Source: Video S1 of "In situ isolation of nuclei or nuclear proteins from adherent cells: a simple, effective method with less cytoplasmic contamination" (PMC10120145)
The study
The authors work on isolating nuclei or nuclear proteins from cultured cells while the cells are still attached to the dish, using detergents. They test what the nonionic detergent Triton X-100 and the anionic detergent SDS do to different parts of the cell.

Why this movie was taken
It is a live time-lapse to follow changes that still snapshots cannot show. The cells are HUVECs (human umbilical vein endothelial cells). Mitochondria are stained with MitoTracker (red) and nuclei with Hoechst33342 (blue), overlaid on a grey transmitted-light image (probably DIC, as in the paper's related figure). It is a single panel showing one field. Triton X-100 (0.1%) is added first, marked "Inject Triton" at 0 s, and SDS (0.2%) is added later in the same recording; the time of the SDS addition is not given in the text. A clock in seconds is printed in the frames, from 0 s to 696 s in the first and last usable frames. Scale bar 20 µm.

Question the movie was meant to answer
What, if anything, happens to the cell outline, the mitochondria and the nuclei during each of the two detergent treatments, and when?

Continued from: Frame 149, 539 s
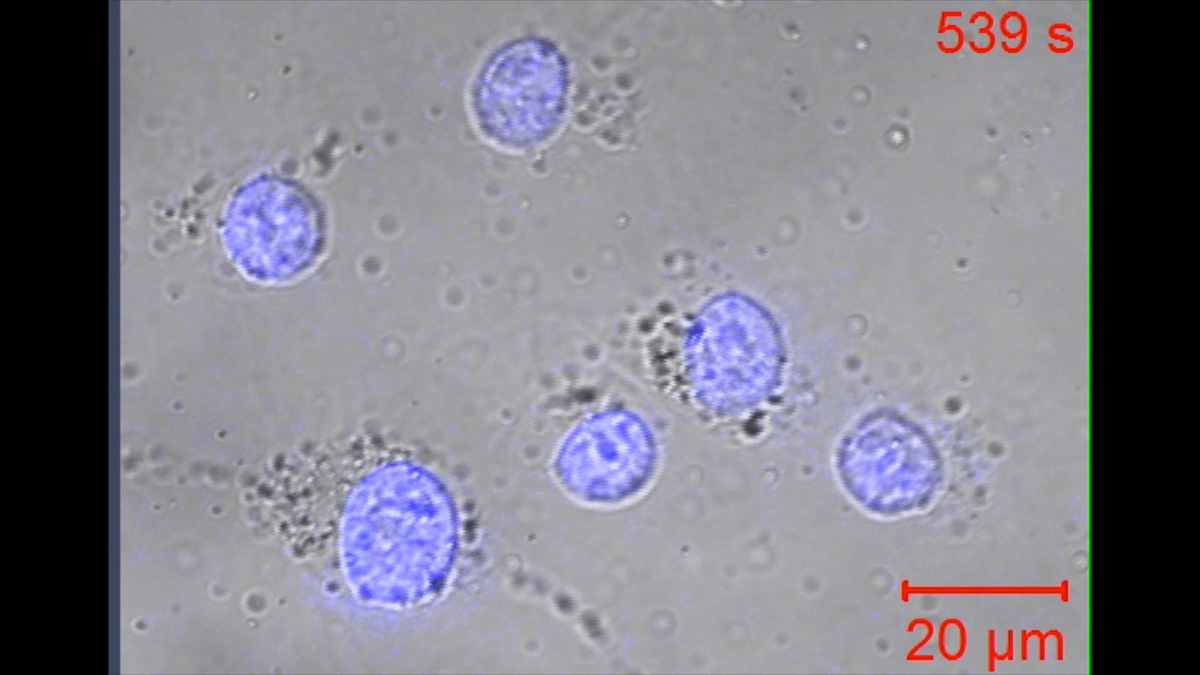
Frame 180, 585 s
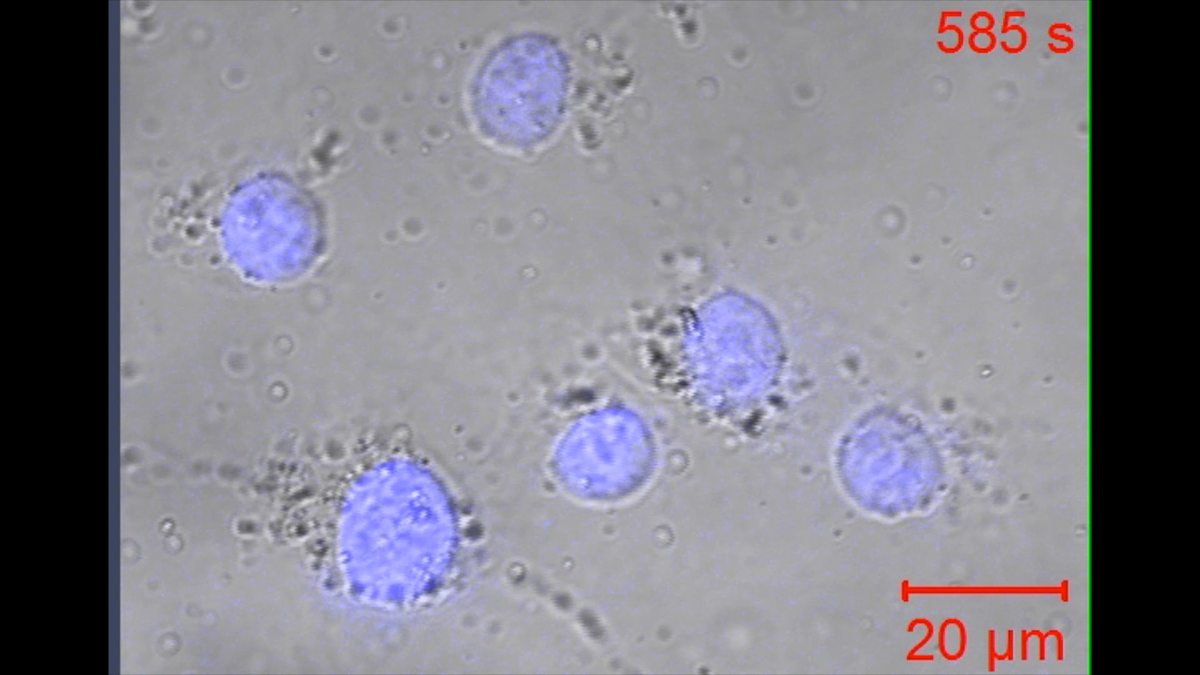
The nuclei are starting to lose the material that makes them refractive, the first clear response to SDS, which is marked as injected at 555 s. Streaking particles at 556 s suggest its delivery. The nuclei still keep most of their internal pattern at 572 s, but by 585 s its contrast has fallen by about a third in every nucleus, most in the right-hand one, and the dark rims soften. The largest nucleus keeps the most detail. SDS is probably unfolding and stripping chromatin and lamina proteins, so the nuclear interior comes to resemble the medium optically. In fixed nuclei, SDS treatment removes proteins that are not cross-linked to DNA (PMC8488379). Nearby granules remain fairly sharp, so defocus alone is unlikely.

Hoechst signal does not fall: in the nuclei where it can be read it rises by a tenth to a fifth between 572 and 585 s. The DNA is therefore still there and still binding dye, and removal of protein may be exposing more of it, though focus could add to a rise this small.

The nuclei keep their oval outlines and nearly the same size, so their boundary, probably the lamina, still confines the DNA. The largest cell's granular remnant also loosens slightly into separate clumps, consistent with SDS breaking protein contacts that Triton spared. The slower evening before 555 s belongs to the Triton phase.

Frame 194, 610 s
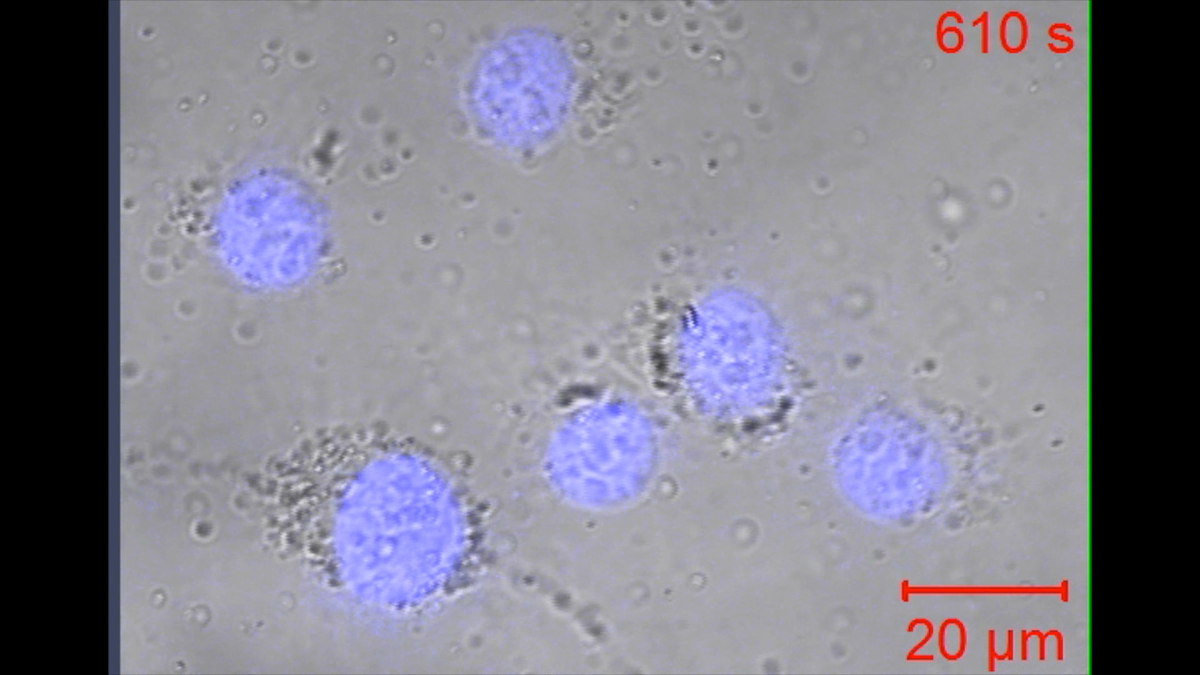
All six nuclei are beginning to swell as SDS weakens what compacts and confines the chromatin. Growth starts at about 592 s, and by 610 s the nuclei are roughly 1 to 2.5 µm wider, the left isolated and right-hand ones most and the upper touching one least. Their sharp optical rims disappear between about 596 and 610 s, which suggests that protein is leaving or water is entering. SDS probably strips chromatin proteins, so the charged DNA repels itself and spreads, while a weakened but still continuous lamina yields slowly. In isolated nuclei, changing chromatin's charge balance by lowering salt also expands the nucleus from within (PMC8933507).

Hoechst signal rises further while the nuclei widen, by about 40% since 585 s in the uppermost, where it can be read best. Swelling alone should dilute the dye, so SDS is probably exposing DNA that protein had shielded, or thicker nuclei fill more of the focal plane. In transmitted light a coarse network around rounded bodies appears, especially in the lower touching and right-hand nuclei. It shows that the protein-rich interior is reorganizing and is not simply lost, but it is not a map of DNA.

The granular remnants stay anchored. The largest cell's becomes a finer, closer mesh rather than continuing to separate into clumps, so SDS is rearranging this material more than dispersing it.

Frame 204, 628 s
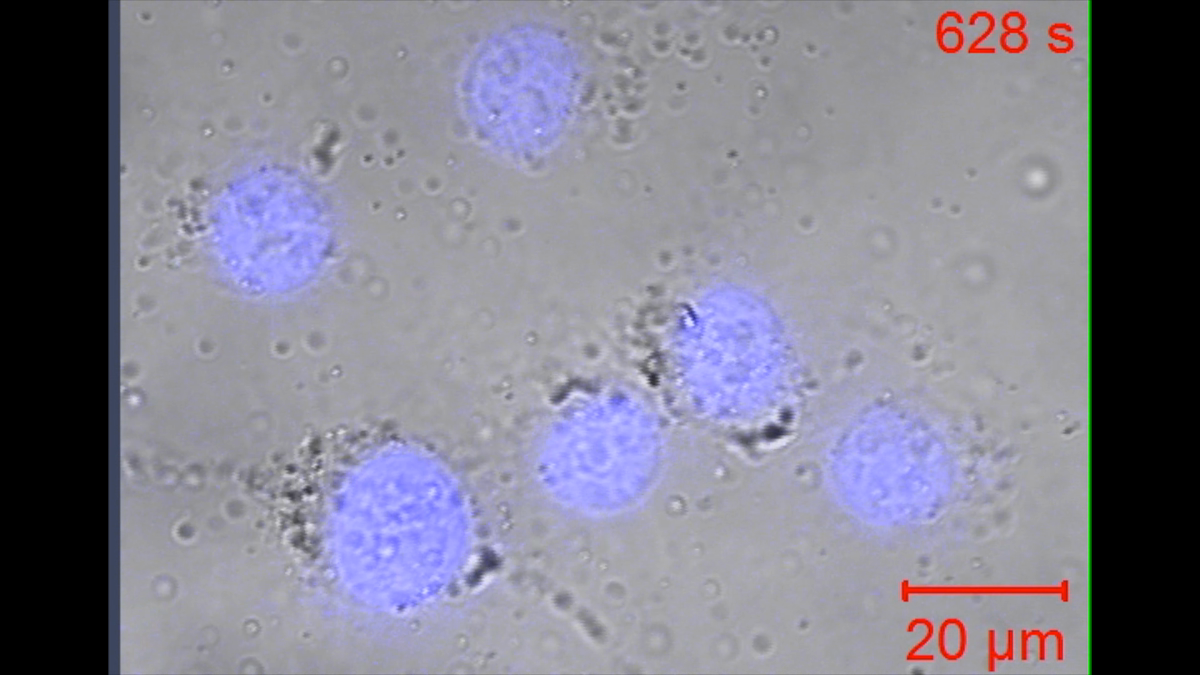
The nuclei keep swelling in all six cells at about 0.1 µm per second, so SDS has probably loosened both the chromatin and the lamina that confines it. Each nucleus widens gradually by about another 1.5-2 µm. Granules beside them remain sharp, so focus drift alone is an unlikely explanation. As SDS removes histones and other proteins, the DNA's uncompensated charge would draw in ions and water, pushing outward against a softened scaffold. The still-rounded outlines suggest that the boundary stretches rather than bursts.

The refractive network softens, notably in the lower touching nucleus, as expected if the remaining protein spreads through a larger volume. Hoechst stops brightening and starts to dim in the uppermost and left isolated nuclei, so dilution by swelling is now overtaking the earlier rise. Faint Hoechst haze around the nuclei could be escaping DNA or out-of-focus signal.

Granules beside the largest nucleus first line its edge, then gather into a dark clump, while the remnant on its other side thins. The expanding nucleus may be displacing material that SDS has freed, so the remnant is now partly dispersing, not just rearranging as at 610 s.

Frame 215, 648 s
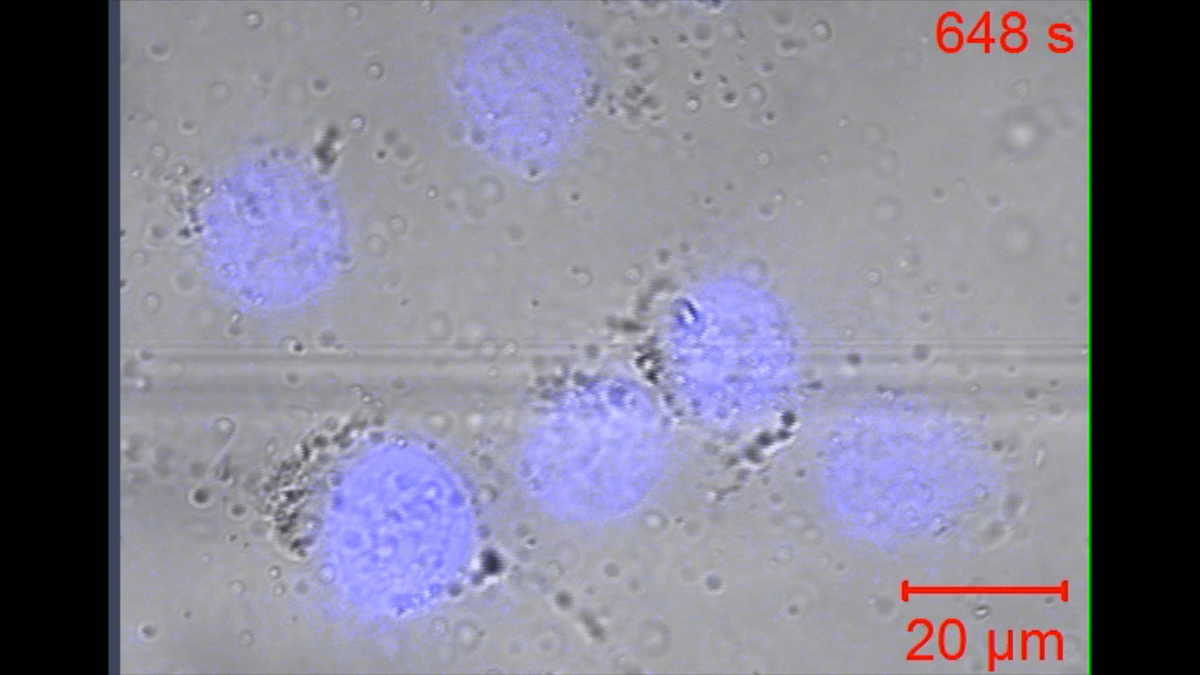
The nuclei continue to swell, slightly faster and less evenly, as SDS probably lets chromatin spread beyond what the weakened lamina can restrain. The right-hand nucleus leads in shape: from about 637 s it bulges toward its granular side, widening from roughly 16 to 21 µm as its edge becomes ragged. The uppermost becomes slightly teardrop-shaped. Most nuclei gain 2.5-3 µm in mean diameter, while the largest and the upper touching one gain about 1.5 µm. The one-sided bulge suggests local scaffold failure there, so the stretching without bursting inferred at 628 s no longer fits every nucleus.

Hoechst now dims clearly in the isolated nuclei and more modestly in the right-hand one, while the signal summed over each nucleus changes little. The same DNA is therefore mainly being spread over more area, and dye loss or bleaching need not contribute yet. The largest nucleus still exceeds the display range, so its steady brightness does not show that its DNA is unchanged, but it keeps more of its internal refractive pattern than the others, which suggests its interior is yielding later.

Dark clumps beside both left-hand touching nuclei break into finer granules, and the right-hand cell's remnant largely scatters, consistent with SDS dissolving protein contacts or swelling chromatin pushing them apart.

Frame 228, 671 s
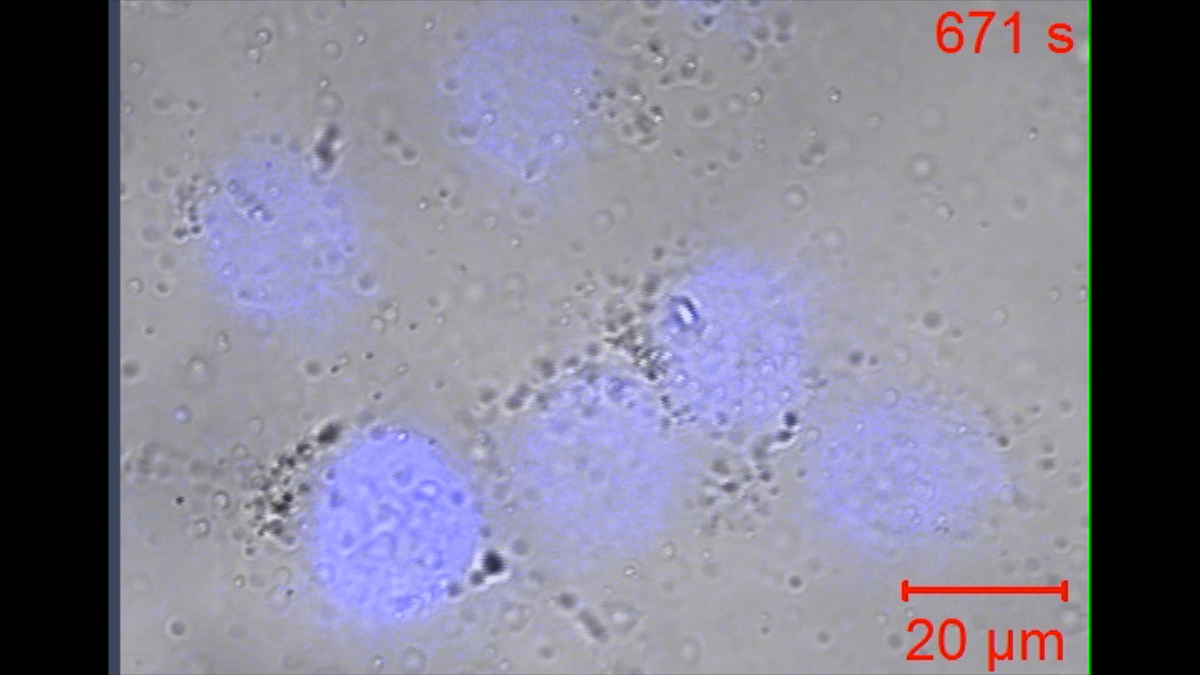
The chromatin keeps unfolding in every nucleus, and the lower touching one now grows fastest. It widens from about 18 to 22-23 µm, although haze from its neighbours blurs its edge, and it pales steadily until only a faint, nearly even Hoechst grain remains. The others gain about 2-3 µm, including the right-hand nucleus that bulged first; the left isolated nucleus spreads chiefly on the side away from its granules. No nucleus has clearly stopped, so the growth looks like a steady gel-like expansion more than a sudden burst when each scaffold yields. Their edges fade into haze without a visible rupture.

The summed Hoechst signal of most nuclei now slips by about a tenth, while weak Hoechst signal rises in the medium far from them. Some DNA or dye is therefore probably leaving, or spreading above and below the focal plane, in addition to dilution.

The largest nucleus gains about 2 µm and stays too bright on the display for its DNA pattern to be read. In transmitted light it shows a coarse network around winding gaps, so protein-rich material is still separating there after it has faded elsewhere.

Granules along the lower touching nucleus spread into a beaded arc, as if pushed outward, while its neighbour's lower clump loosens.

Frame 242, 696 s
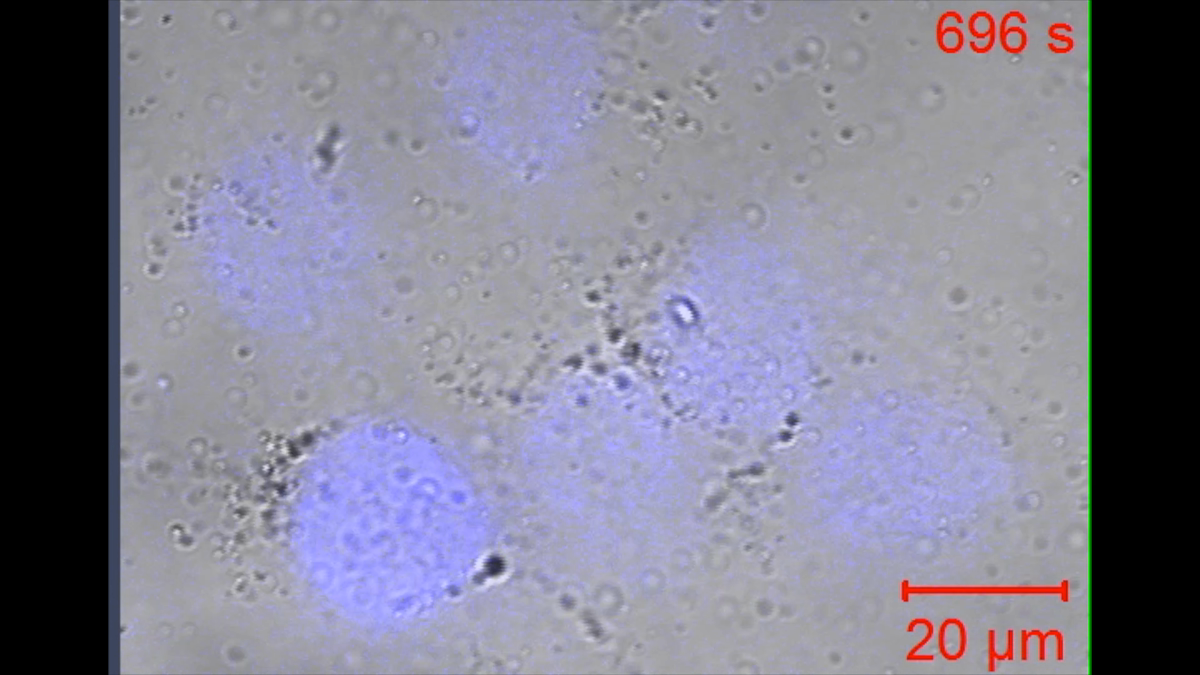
Swelling is now slowing in most nuclei, which become faint chromatin gels, while the largest keeps growing. The uppermost, right-hand and lower touching nuclei gain only about 0.5-1 µm, which supports the idea that expansion slows once its push is spent, perhaps held by DNA entanglement. The largest widens gradually from about 22.5 to 24 µm, mostly toward its granules, and its winding refractive network gives way to a finer, more even texture with small round gaps. It still has the brightest Hoechst stain and clearest edge, and only now begins to dim below the display limit, so its chromatin and scaffold have probably yielded only partly; why it lags is unclear.

The upper touching nucleus pales and sheds a wide Hoechst haze, and its lower neighbour nearly merges with the background. The summed Hoechst signal of the five faint nuclei falls by about 10-25% although they grow little, and weak signal keeps rising across the field. Dilution alone no longer explains the paling: DNA or dye is probably leaving them or moving out of the focal plane, perhaps helped by SDS displacing dye.

The beaded arc beside the lower touching nucleus breaks up and scatters, mainly after 692 s, and granules beside the largest nucleus spread outward. SDS is thus loosening the remnants Triton left anchored, although every nucleus remains in place as swollen DNA, not fully dispersed.

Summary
Triton and SDS take these endothelial cells apart in two stages, probably because lipid and protein hold different compartments together. The cells keep sharp outlines until at least 35 s after the Triton mark. Their plasma membranes become ragged by 42 s and break down by 59 s, while small vesicles appear over the dish. The mitochondria lose MitoTracker steeply between about 50 and 79 s while dye appears in the medium, with 7-8% left to 88 s in the three slowest cells. Anchored oval nuclei and granular remnants then persist for minutes, even when a flow at 280 s sweeps most vesicles away. Their probable support is lamina, chromatin and cytoskeletal protein, none of which is labelled.

After the SDS mark at 555 s, the nuclei lose refractive contrast between about 572 and 585 s while their Hoechst signal rises. From about 592 s all six swell at roughly 0.1 µm per second until about 670 s, then most slow. By 696 s five nuclei are pale, diffuse Hoechst patches about 1.6-2.1 times their earlier diameter, and the largest is swollen about 1.5 times and still bright. SDS has probably stripped chromatin proteins and weakened the lamina, letting charged DNA spread. The granular remnants also loosen and scatter.

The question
The movie answers this clearly for sequence and timing, but only partly for mechanism. In Triton, cell outlines fail first (42-59 s), then MitoTracker disappears (mostly by 79 s, clear by 110 s), while nuclei keep their place, size and shape (compare 0, 59 and 396 s), with some loss of internal refractive contrast from about 400 s. In SDS (marked 555 s), the nuclei first lose optical contrast and rims (572-610 s), then swell, and pale only from about 620 s (585, 610, 648 and 696 s); outlines and mitochondrial dye were already gone.

MitoTracker loss does not prove mitochondria dissolved, and envelope membranes are not visible. Hoechst exceeds the display range in much of each nucleus until late swelling, so fine DNA pattern cannot be read; the nuclear texture seen is mostly from transmitted light. SDS followed Triton in one field without a buffer control, so SDS alone is untested and swelling cannot be assigned wholly to it.

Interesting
1. The largest nucleus swells proportionally least and keeps its refractive texture longest in SDS, although its cell is not the last to lose MitoTracker: two touching neighbours fade just as late. It may carry more DNA or lamin, or receive less detergent. The lag is visible, but its brightness is partly a display limit and this is one cell. Lamin staining, DNA content, unclipped Hoechst and controlled perfusion across many cells would test it.

2. Hoechst signal rises before it falls: summed over the nucleus it roughly doubles between 576 and 639 s in the uppermost and left nuclei. SDS may expose DNA that proteins had shielded, or swelling may bring more DNA into the focal plane. I am moderately confident of the rise, less of its cause; live histone markers, raw intensities and focal stacks would separate these.

3. Hoechst-channel crescents outside some nuclei (59 s) are remnants of weak Hoechst signal that filled the cytoplasm before Triton, and they blur and thin by 396 s. They could be dye bound to cytoplasmic RNA, or dye in residual membrane. They are visible, but their identity is uncertain. RNase or DNase treatment, an RNA dye and an ER marker would distinguish these.

